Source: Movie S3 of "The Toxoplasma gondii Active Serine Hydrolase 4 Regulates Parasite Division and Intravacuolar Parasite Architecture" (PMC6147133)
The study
The authors delete the gene for ASH4 (active serine hydrolase 4) in the parasite Toxoplasma gondii and test what the enzyme does in parasite growth. The parasite lives in a vacuole inside a host cell and multiplies there asexually, two daughters forming within each mother.

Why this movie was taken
It is part of the live imaging of parasites without ASH4 (Δash4, made in an RH Δku80 strain). They grow in human foreskin fibroblasts. The parasites express Tandem Tomato, a red fluorescent protein that fills their cytosol, shown here in grey; the host cells are not labelled. Single panel, epifluorescence, one frame every 10 min, with the clock running from 0 to 810 min. Imaging began 6 to 8 h after infection. Scale bar 5 µm. Two red arrows on the first frame point out parasites to follow; the caption links the arrow to a still figure, but the same wording is used for other movies, so that link is unsure.

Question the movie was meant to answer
How does division proceed, over time, in individual parasites that lack ASH4?

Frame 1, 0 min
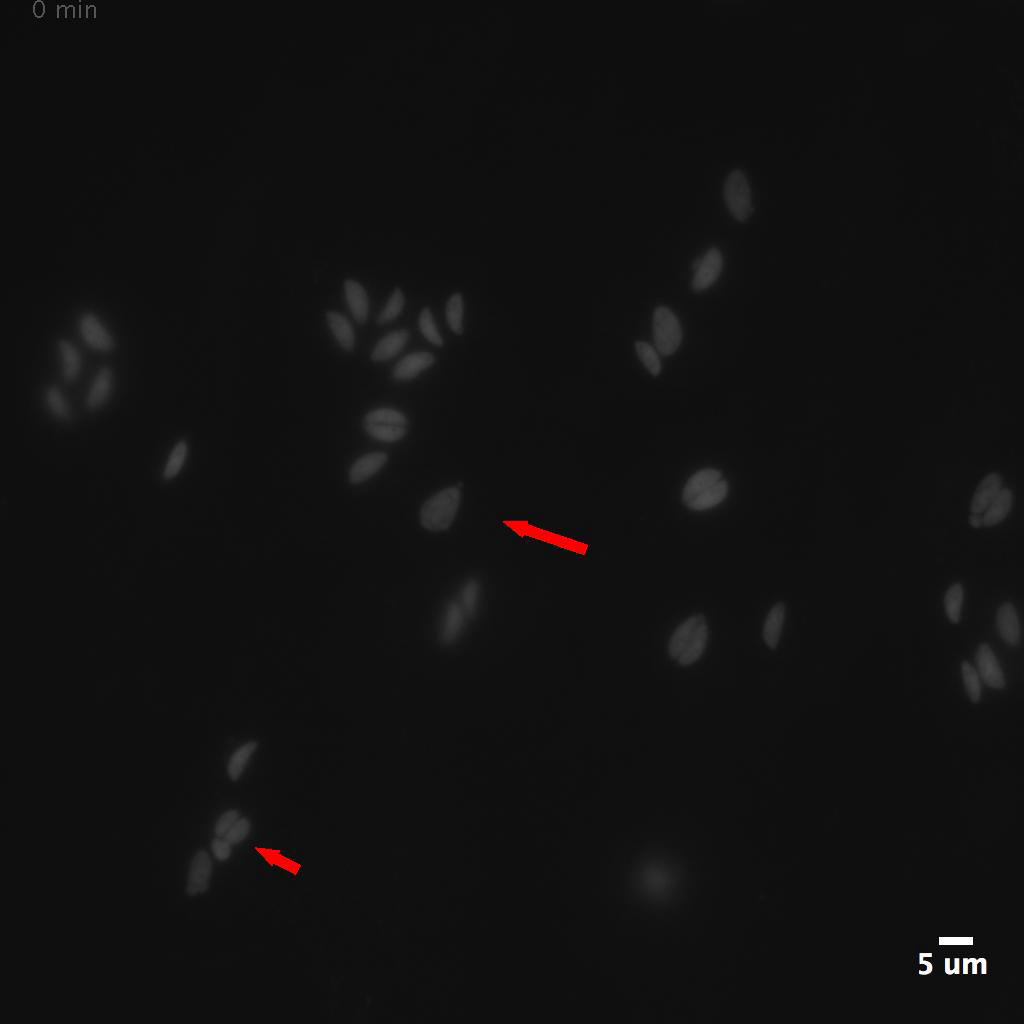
Each glowing body is a Toxoplasma tachyzoite lacking ASH4, its cytosol filled with Tandem Tomato; the fibroblasts and the vacuole membranes around the parasites are unlabelled. Tachyzoites normally multiply by endodyogeny: two daughters assemble inside the mother, each on its own scaffold of flattened membrane sacs and microtubules, then emerge wrapped in her plasma membrane. Sisters often stay joined at their basal ends through a residual body, and repeated rounds typically build an ordered rosette. ASH4 belongs to the serine hydrolases, but its role here is unknown, so the movie asks which steps proceed without it: daughter assembly, separation or later arrangement.

At 6 to 8 h after infection, the parasites are at different stages. Slender crescents about 6 µm long are probably between divisions. Broader parasites, such as the upper arrowed one, may be preparing to divide or already budding. Several ovals are split by a dark seam, where cytosol is excluded between two daughters still inside the mother or two just-separated sisters lying side by side; one frame cannot distinguish these. At the lower arrow, two paired lobes carry a smaller rounded lobe at one end, possibly leftover maternal cytoplasm or part of another parasite. Division is therefore at least initiated without ASH4.

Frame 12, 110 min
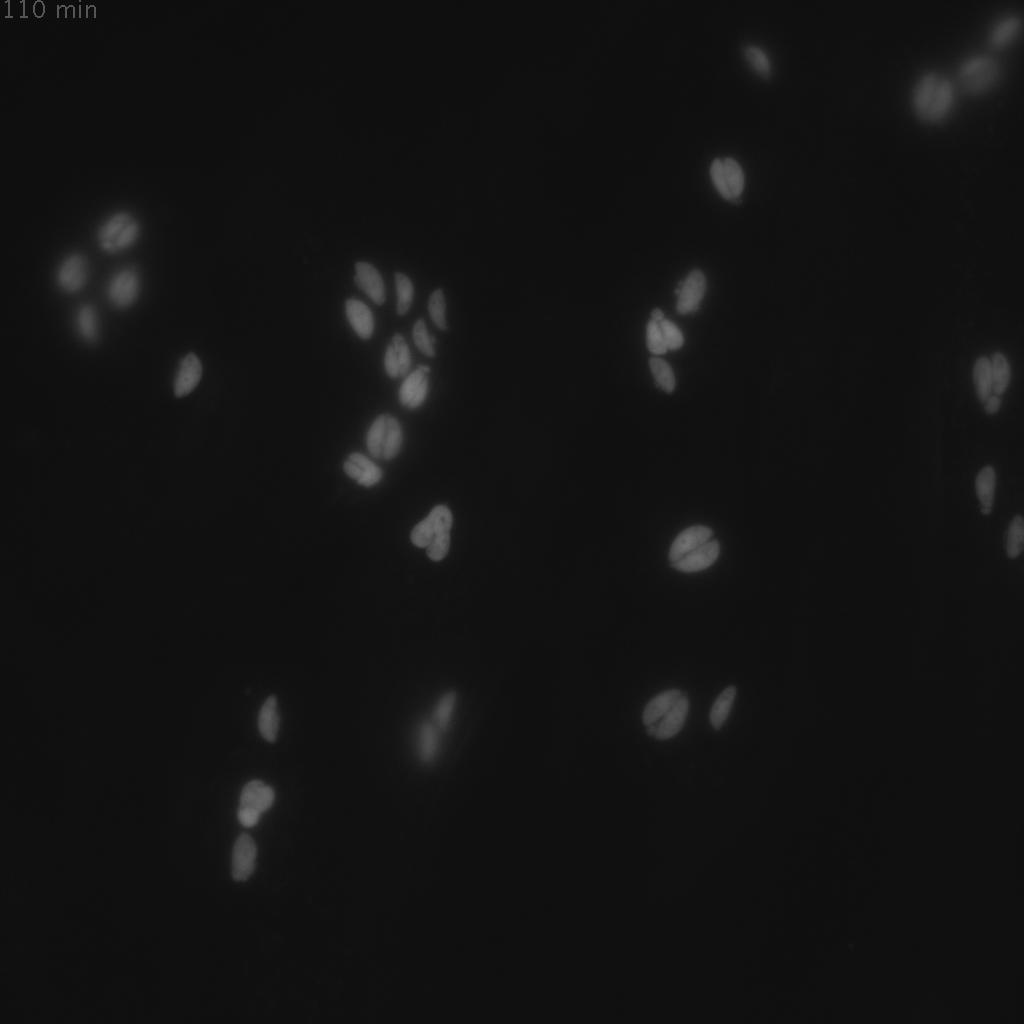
Without ASH4, daughters still emerge from their mothers, but several stay joined or keep an extra lobe. The mother at the upper end of the right-hand row is heart-shaped by 60 min, its daughters' tips probably parting before their bases, and by 110 min it is a closely apposed pair. Another broad mother lower in that row also becomes two lobes with a small knob.

The upper arrowed mother behaves differently: it turns lobed within 20 min, is three-lobed by 40 min and keeps that form. The third lobe could be maternal cytoplasm not taken up by the daughters, or a third daughter; a cytosolic marker cannot tell. The lower arrowed cluster also fails to resolve, and the pair at the right edge retains its small end lobe.

The seamed ovals that persist throughout are more likely sisters than daughters inside a mother. Other parasites in the large cluster broaden and gain seams, so new divisions continue asynchronously. No wild-type comparison is shown, so slowness cannot be judged.

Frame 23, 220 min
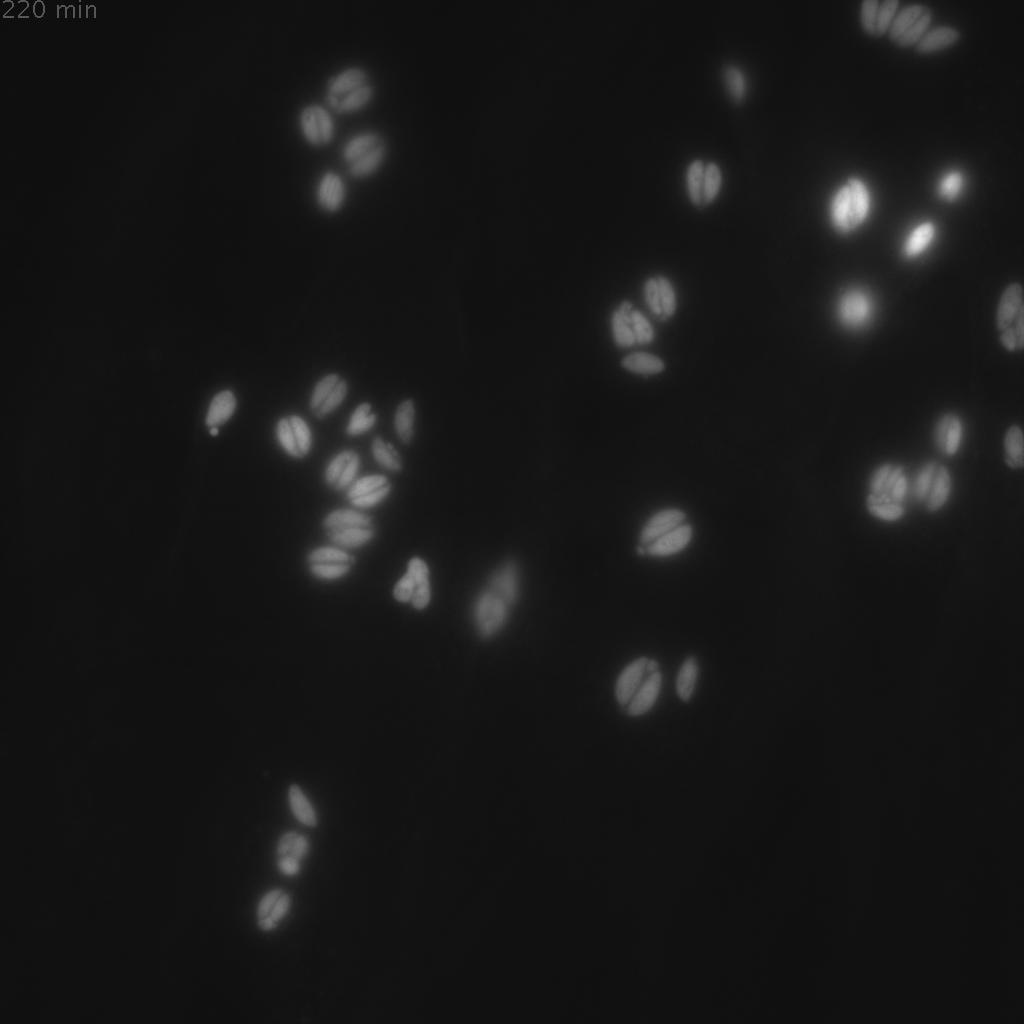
Division without ASH4 continues through the population, and at least one sister pair has gone on to another round. That pair, carried toward the right edge in its moving group, is still two-lobed at 180 min, turns jagged by 200 min and is about four lobes with a cap at one end by 220 min. Both sisters probably budded nearly together, as parasites sharing a vacuole and residual body often do.

In the large cluster, several broad mothers notch at one end and become seamed pairs by 220 min, while smaller neighbours lag. The parasite below the lower arrowed cluster also becomes a pair with a basal knob, and the lone parasite beside the large cluster gains a bead at its tip, possibly extruded cytoplasm.

Both arrowed parasites stay lobed, so their unresolved form has lasted well beyond emergence; incomplete separation or leftover maternal cytoplasm remain possible causes. Whole groups shift together, probably because host fibroblasts move, which also brings the brighter parasites into view.

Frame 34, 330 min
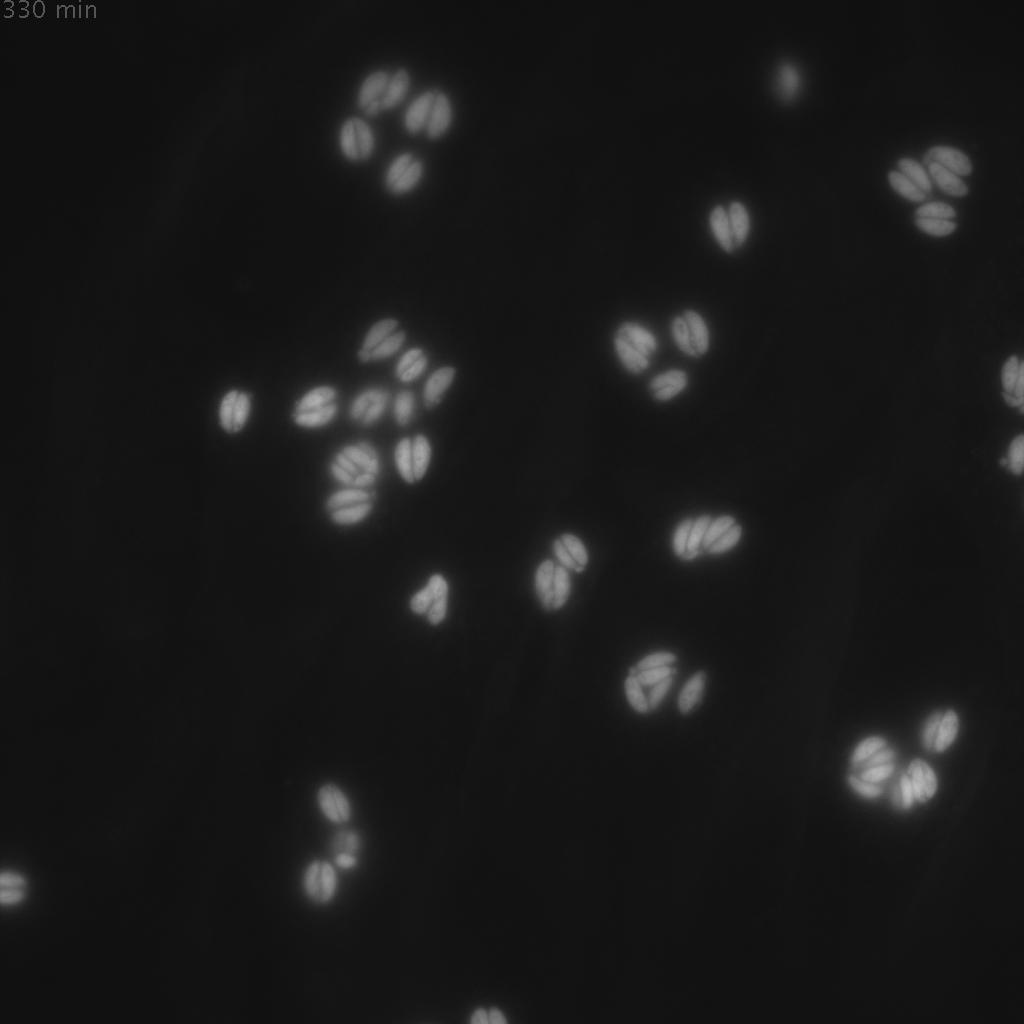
Most parasites lacking ASH4 keep cycling, and sister pairs now divide together in several vacuoles. The mid-field pair with a small basal knob turns jagged at 250 min and is four parasites in a row by 280 min; the pair below it turns jagged at 280 min and is a compact group of four by about 300 min. The largest pair in the large cluster and a second pair in the right-hand group follow, each with about four lobes by 330 min. Emergence takes only about 20-30 min, and both sisters complete it nearly in step, probably because they share cytoplasm through the residual body, as photobleaching has shown for RH parasites in one vacuole (PMC5477499). The slender parasite beside the compact four stays single, so it is probably in a separate vacuole.

The beaded lone parasite notches by 240 min and becomes a clean pair, so its bead probably accompanied emergence. The pair below the lower arrowed cluster also loses its knob, so such leftovers can be temporary, resorbed or shed.

Both arrowed parasites remain lobed without multiplying further. Their arrest-like state is thus not universal without ASH4, though normal separation of the new fours remains unproven.

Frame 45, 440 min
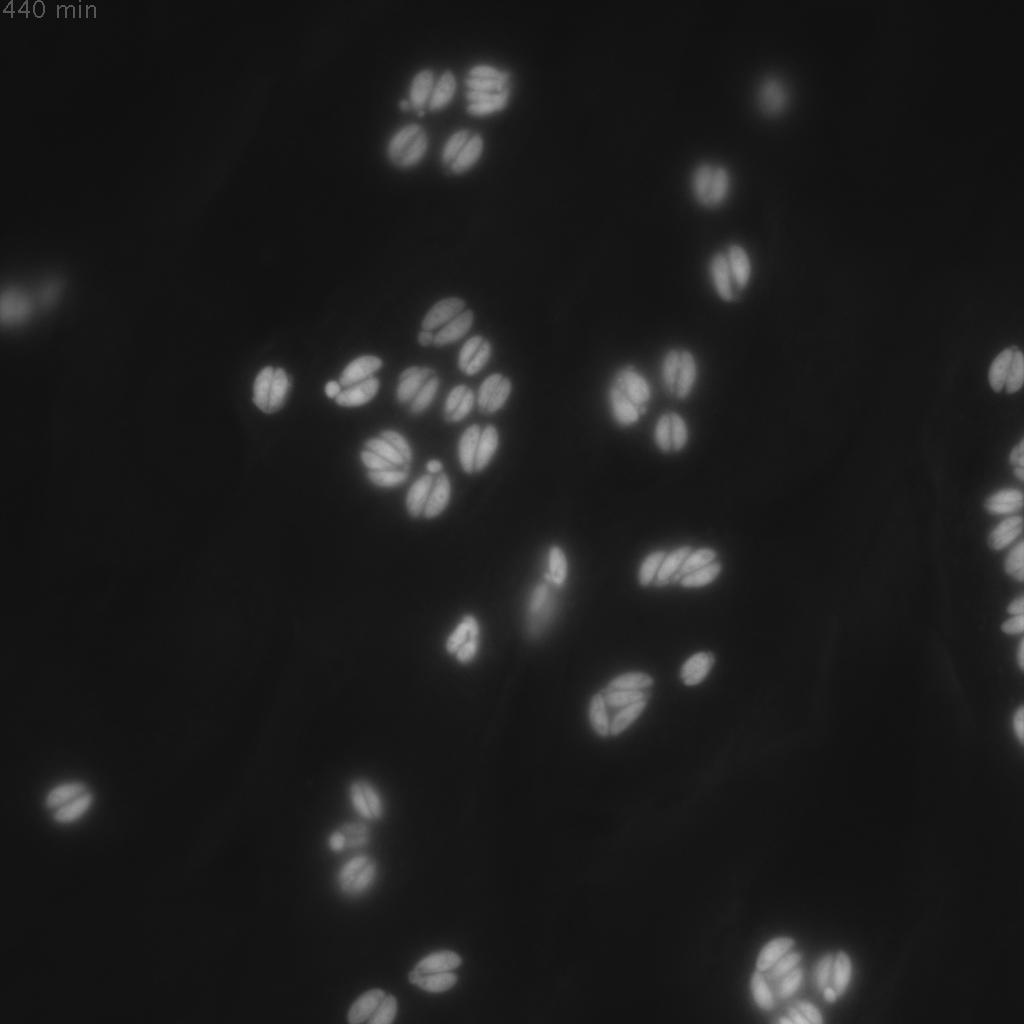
Without ASH4, lagging parasites catch up and some pairs advance to four. The slender parasite at the right of the large cluster broadens and becomes a pair, as does the small parasite in the mid-field trio; the one beside the compact four turns jagged at 390 min, then forms a shorter, broad oval, probably its daughters emerging. In the uppermost group, one pair is still smooth at 420 min, turns jagged at 430 min and is a stack of four by 440 min, while its neighbours stay paired, which fits separate vacuoles keeping their own cell-cycle timing.

Round cytosol-filled beads swell on three large-cluster pairs that already existed at 330 min, one from about 340 min and all three distinct by about 400 min, mostly at one end of the seam; a pair in the uppermost group carries them too. Beads therefore need not accompany emergence; a swelling residual body or extruded cytoplasm is possible.

The mid-field fours persist without another round, probably growing before budding. Both arrowed parasites remain lobed, the lower with a bright round body, and neither clearly multiplies.

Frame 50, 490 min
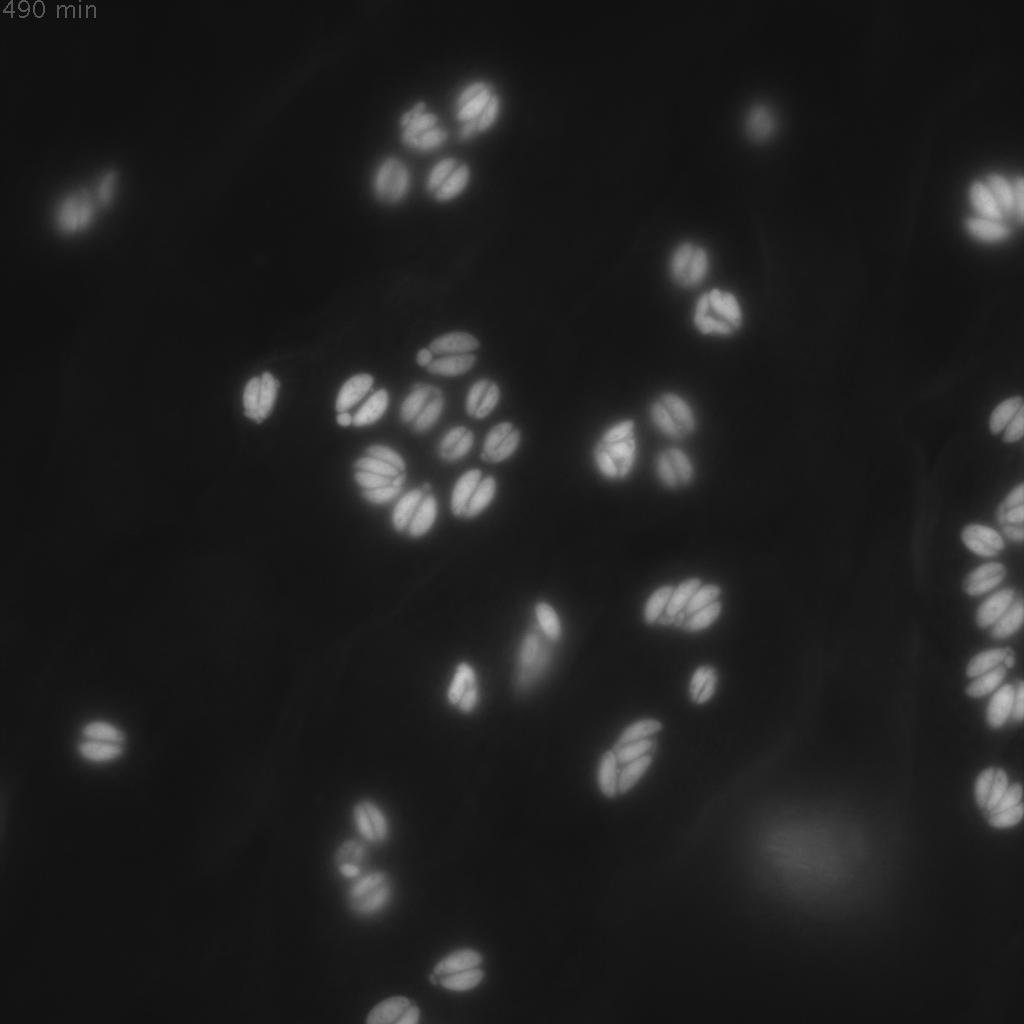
Pairs lacking ASH4 are still advancing to fours, each on its own schedule. One of the two pairs above the mid-field trio stays a simple pair until about 480 min and is a compact group of about four by 490 min, so emergence is again quick, while its neighbour remains two. A bead-bearing pair in the uppermost group and the largest pair in the trio also become irregular, multi-lobed groups. The broad oval beside the mid-field four now has a clear seam, supporting the earlier guess that its daughters were emerging.

In the large cluster, one bead shrinks almost to nothing while two others persist on their pairs, so cytoplasm is probably drawn back or shed at different rates. Both arrowed parasites remain lobed without multiplying. The lower one is left as a dim body with a bright cap: it has hardly brightened since about 160 min, while Tandem Tomato in the other parasites rose by more than half, so it has probably stopped growing and may be degenerating. The upper one brightens with its neighbours.

The lowest group on the right blurs together at 460 min and then leaves focus as one glow, probably because its host fibroblast rounded up or detached rather than because parasites egressed.

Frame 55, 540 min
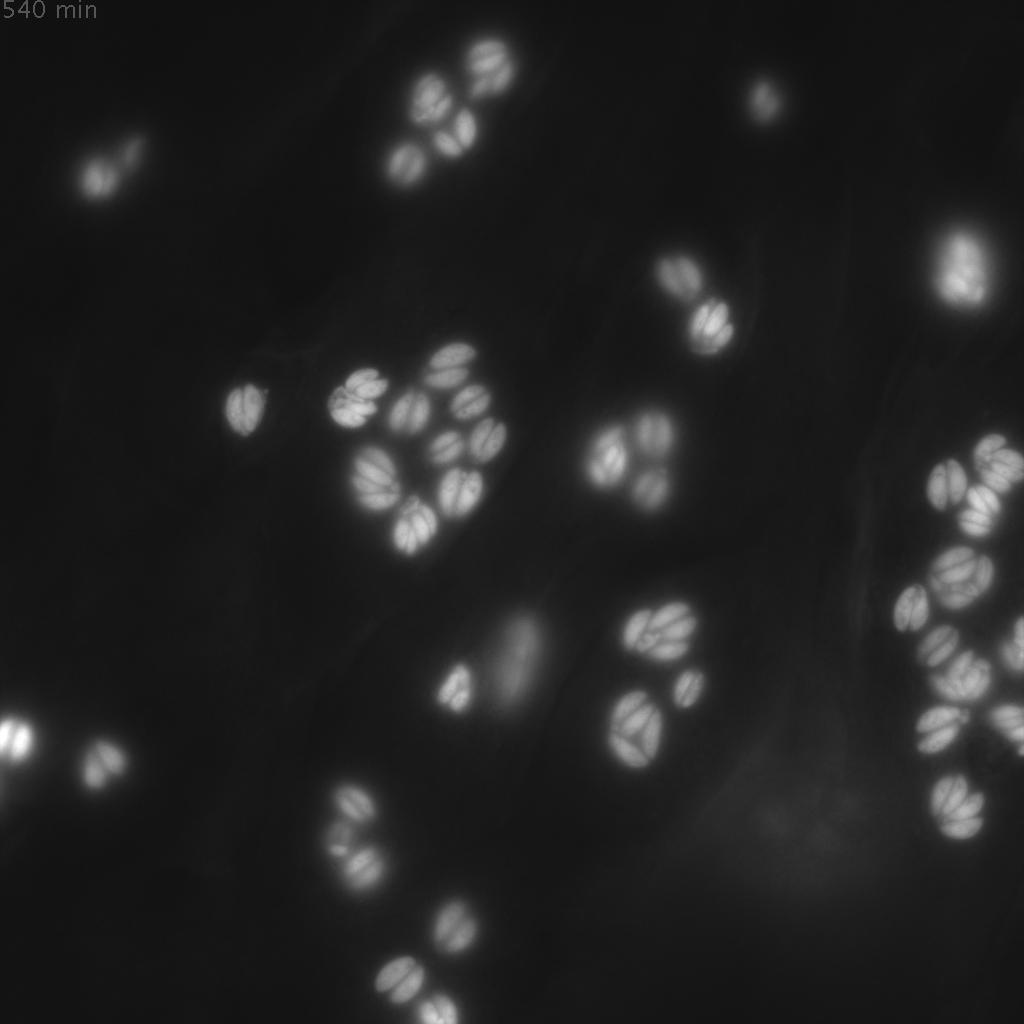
Without ASH4, another set of pairs goes to four, and each time both sisters bud almost together. In the large cluster, the pair at its left edge, which had carried a bead, is still a seamed pair at 510 min, turns jagged at 520 min and is about four lobes by 540 min. The pair at the cluster's base notches over the same time, and one in the right-hand row also becomes a compact four. Emergence again takes about 20-30 min. The left-edge pair's bead is no longer distinct afterwards, so carrying one did not block another round; it was probably resorbed or hidden among the daughters.

Existing fours rearrange without multiplying: the mid-field row bunches up and the long group below it becomes a rounded oval, probably as growing parasites shift within their vacuole. This is packing, though, not yet a clear rosette.

The upper arrowed parasite stays three-lobed, and the lower stays dim with its bright cap, so their block persists while neighbours divide.

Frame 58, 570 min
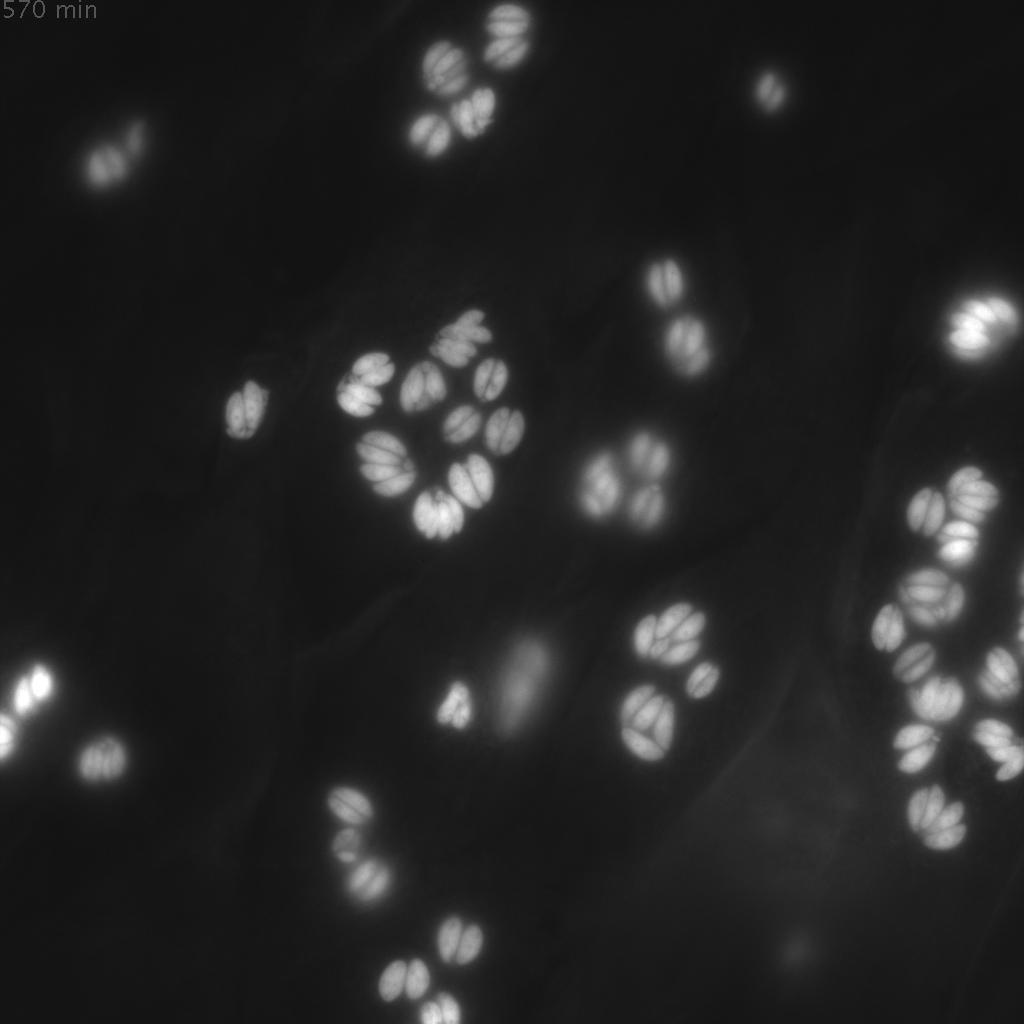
Parasites without ASH4 are still passing from two to four. At the top of the large cluster, a pair stays smooth until 550 min, turns jagged at 560 min and is about four lobes by 570 min. A small pair in the uppermost group does the same, both sisters budding nearly together. The group at the cluster's base, notched earlier, has now opened into about four parasites side by side.

Older families loosen rather than multiply. One uppermost four parts into two stacked pairs, the lowest four in the right-hand row splays into two, and several sister pairs spread into a V. The sisters are probably still tethered at their bases while their free ends swing out, though the residual body itself is unlabelled. So separation does proceed to some degree without ASH4.

The bright group near the right edge resolves into at least five parasites, mainly by coming into focus, so this is no evidence of new division. Both arrowed parasites show no further multiplication.

